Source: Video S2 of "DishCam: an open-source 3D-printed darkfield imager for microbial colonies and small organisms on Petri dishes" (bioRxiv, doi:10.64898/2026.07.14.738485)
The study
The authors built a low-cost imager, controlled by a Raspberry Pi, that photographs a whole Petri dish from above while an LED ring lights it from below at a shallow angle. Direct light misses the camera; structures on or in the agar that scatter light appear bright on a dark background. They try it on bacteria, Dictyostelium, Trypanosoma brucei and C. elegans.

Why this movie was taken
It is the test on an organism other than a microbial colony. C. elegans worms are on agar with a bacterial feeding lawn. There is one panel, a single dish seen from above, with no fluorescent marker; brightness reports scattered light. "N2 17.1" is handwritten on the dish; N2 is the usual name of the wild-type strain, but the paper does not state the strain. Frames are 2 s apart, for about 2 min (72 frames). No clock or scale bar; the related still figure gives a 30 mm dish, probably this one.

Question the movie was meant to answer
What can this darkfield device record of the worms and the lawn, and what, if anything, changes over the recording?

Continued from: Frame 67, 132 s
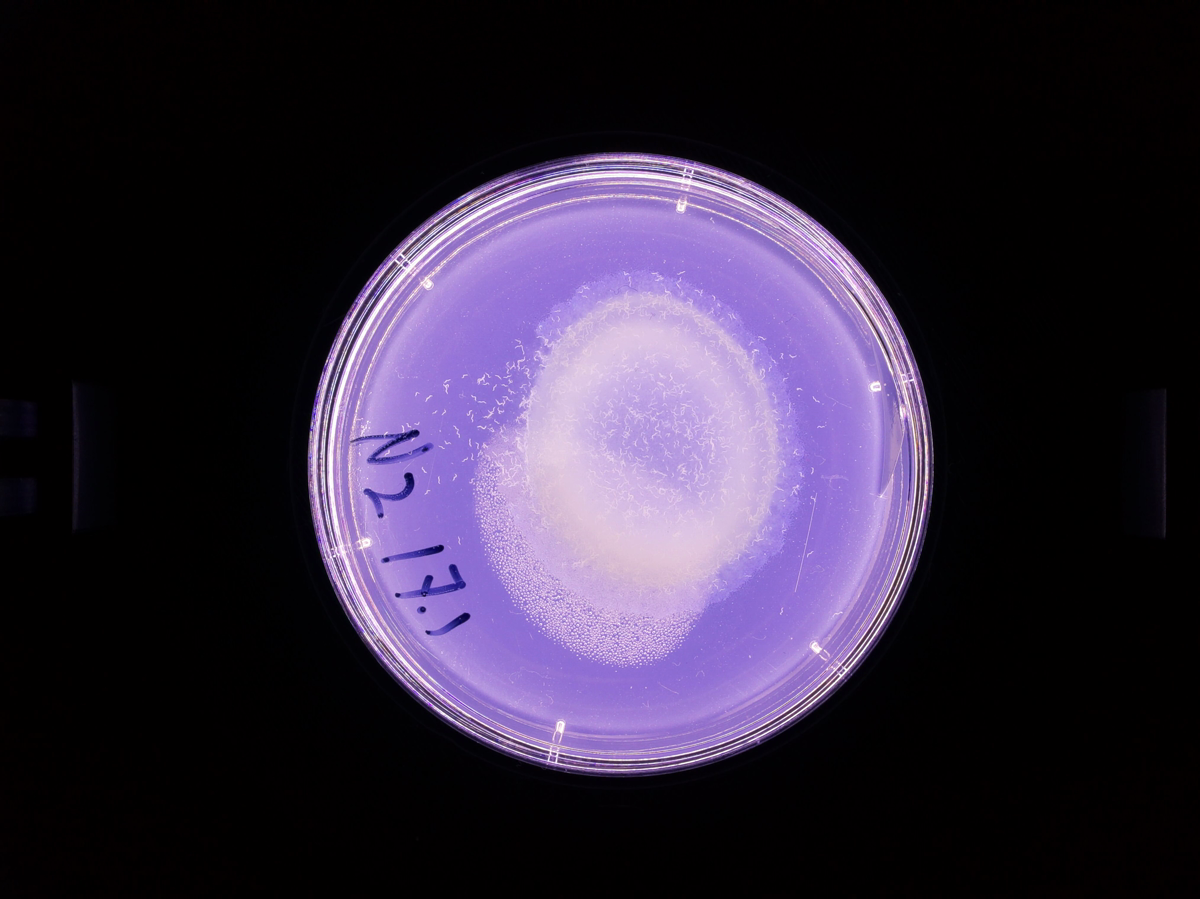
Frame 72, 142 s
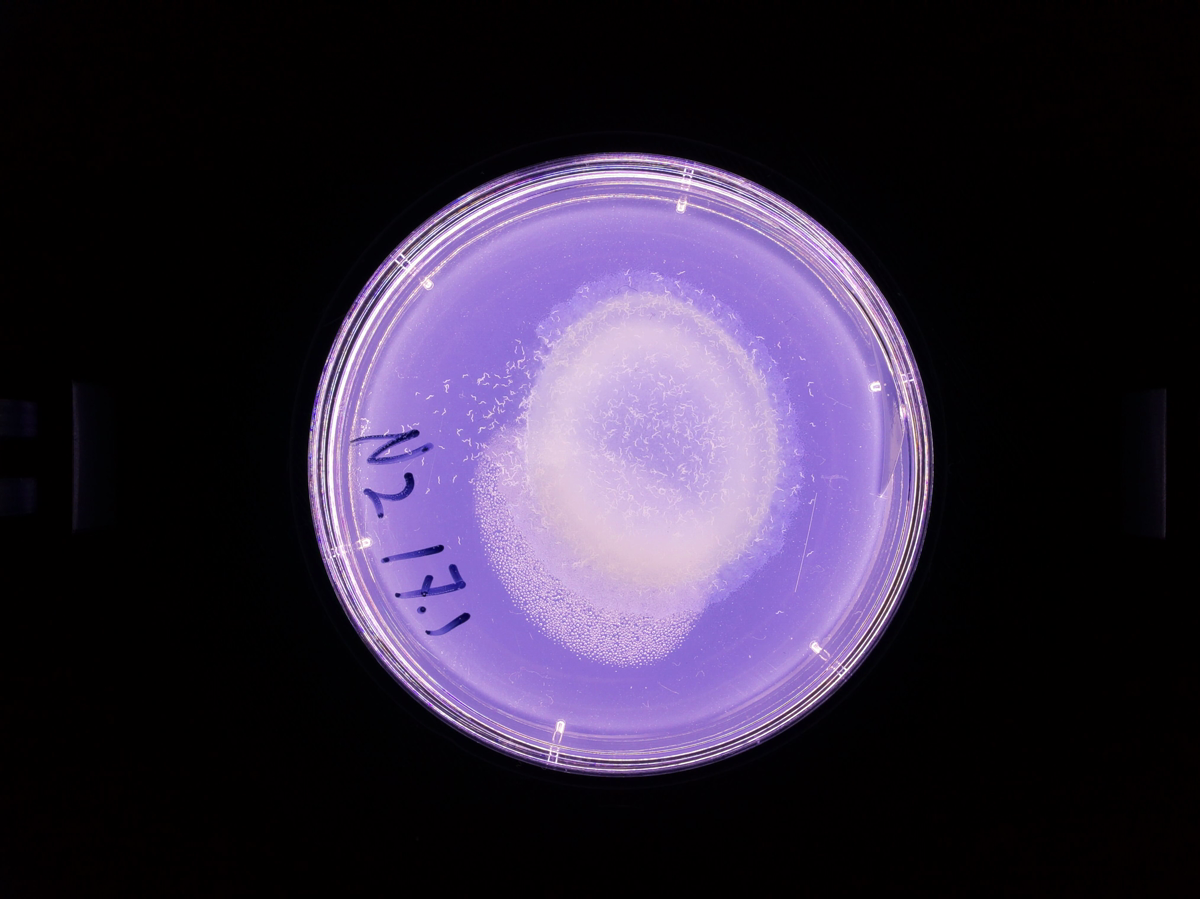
The worms are still active in the recording's last 10 s, mostly bending and shifting locally. Animals in the loose group change posture and spacing within the same bounds, while the worm on its label side finishes its curved run, about 0.7 mm more at 0.09 mm/s on the assumed scale, in the direction of the patch and lawn. One worm has by now crawled three body lengths away from its former partner beside the "2"; the others there keep their places. The isolated animals beyond the scalloped fringe shift by up to about a body length, without a sustained run.

Across the 142 s, individuals switch between runs and local movement while the population's distribution holds. A mixture of search, reversals and dwelling would give this pattern, with some worms perhaps held by invisible thin bacteria. Whether food slows them remains unanswered: most worms that can be followed in the lawn centre hardly travel, but so do most in the loose group, and crowding probably hides faster ones.

The lawn ends with the same outline and thickness pattern. The device therefore records unlabelled posture and crawling well on open agar, less completely in the thin lawn, and poorly in dense bacteria; grazing and growth would need a longer recording.

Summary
C. elegans crawls by alternating contractions of dorsal and ventral body-wall muscle, and in other work food shifts it between roaming and dwelling. Here, a population of worms of similar size, probably larvae about 0.5 mm long if the dish is 30 mm, occupies a bacterial lawn and nearby agar. Bodies change posture within 2 s, so many animals are active. From about 6 s to the end, a few isolated worms make sustained runs at roughly 0.07-0.13 mm/s in differing directions. One leaves the far fringe, nears the dish wall by 42 s, turns back, stops short of the lawn at about 60 s and loops outward again. Another emerges from the beaded patch at about 58 s and crawls outward to the edge of the agar by 132 s. A third returns from the wall to the fringe (24 to about 78 s). Meanwhile most worms beside the "2" stay near their places, although one crawls slowly away after about 96 s. The loose group outside the lawn reshuffles within its bounds from 0 to 142 s. A star-like knot of bodies there forms at about 50-58 s, loosens from about 86 s and has come apart by 114 s. The population neither gathers nor disperses, probably because most animals move locally and the few runs point in different directions. The lawn's outline and thickness pattern do not visibly change.

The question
Partly answered. The device records unlabelled worms, their approximate posture and, for isolated animals on open agar, their crawling paths over a minute or more (6-132 s). It also shows the lawn's dense band, thin centre and scalloped fringe, and worms within the thin centre (0, 70, 142 s). Worm positions and postures change, whereas the population's distribution and the lawn do not detectably change between 0 and 142 s. The movie does not resolve feeding, head-tail direction or grazing. In the thin centre, most worms that can be followed shift less than 0.1 mm in 10 s. The same is true in the loose group, and crowding hides fast animals, so slowing on food cannot be judged. Dense bacteria may hide worms, so true density across the lawn cannot be judged either.

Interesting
1. Some worms run while others on apparently similar agar hardly travel for a minute or more. They may differ in behavioural state, stage or health. The difference is clear for isolated animals, and the slow worm that set off beside the "2" suggests that state can change, but the cause is unknown. Tracking stage-matched worms for longer, at higher magnification, would test it.

2. Runners do not simply head for food: one turns away close to the lawn and another crawls from the beaded patch out to the edge of the agar. Undirected search would give this, and so would a mixture of leaving and returning. The paths are clear, but there are only a few animals. Filming many runners with and without a lawn would show whether food biases their turns.

3. The loose group stays outside the visible lawn for all 142 s. Thin bacteria could hold the worms, they could be searching locally, or they could be lingering where they were deposited. Its persistence is clear; the explanation is a guess. If the strain is N2, which feeds alone rather than in groups [PMC6224195], social attraction is a less likely reason, and the knot's break-up fits chance entanglement. Culturing or staining swabs of that agar, and filming from worm transfer onward, would separate these possibilities.

4. Worms appear plentiful in the thin lawn centre and sparse in the dense band. They could prefer the centre, perhaps for its bacterial density, or have grazed it thin. Confidence in a real difference is low, because bright bacteria hide worms. Fluorescent worms would give fair counts, and a worm-free lawn filmed over hours would show whether the centre thins without grazing.

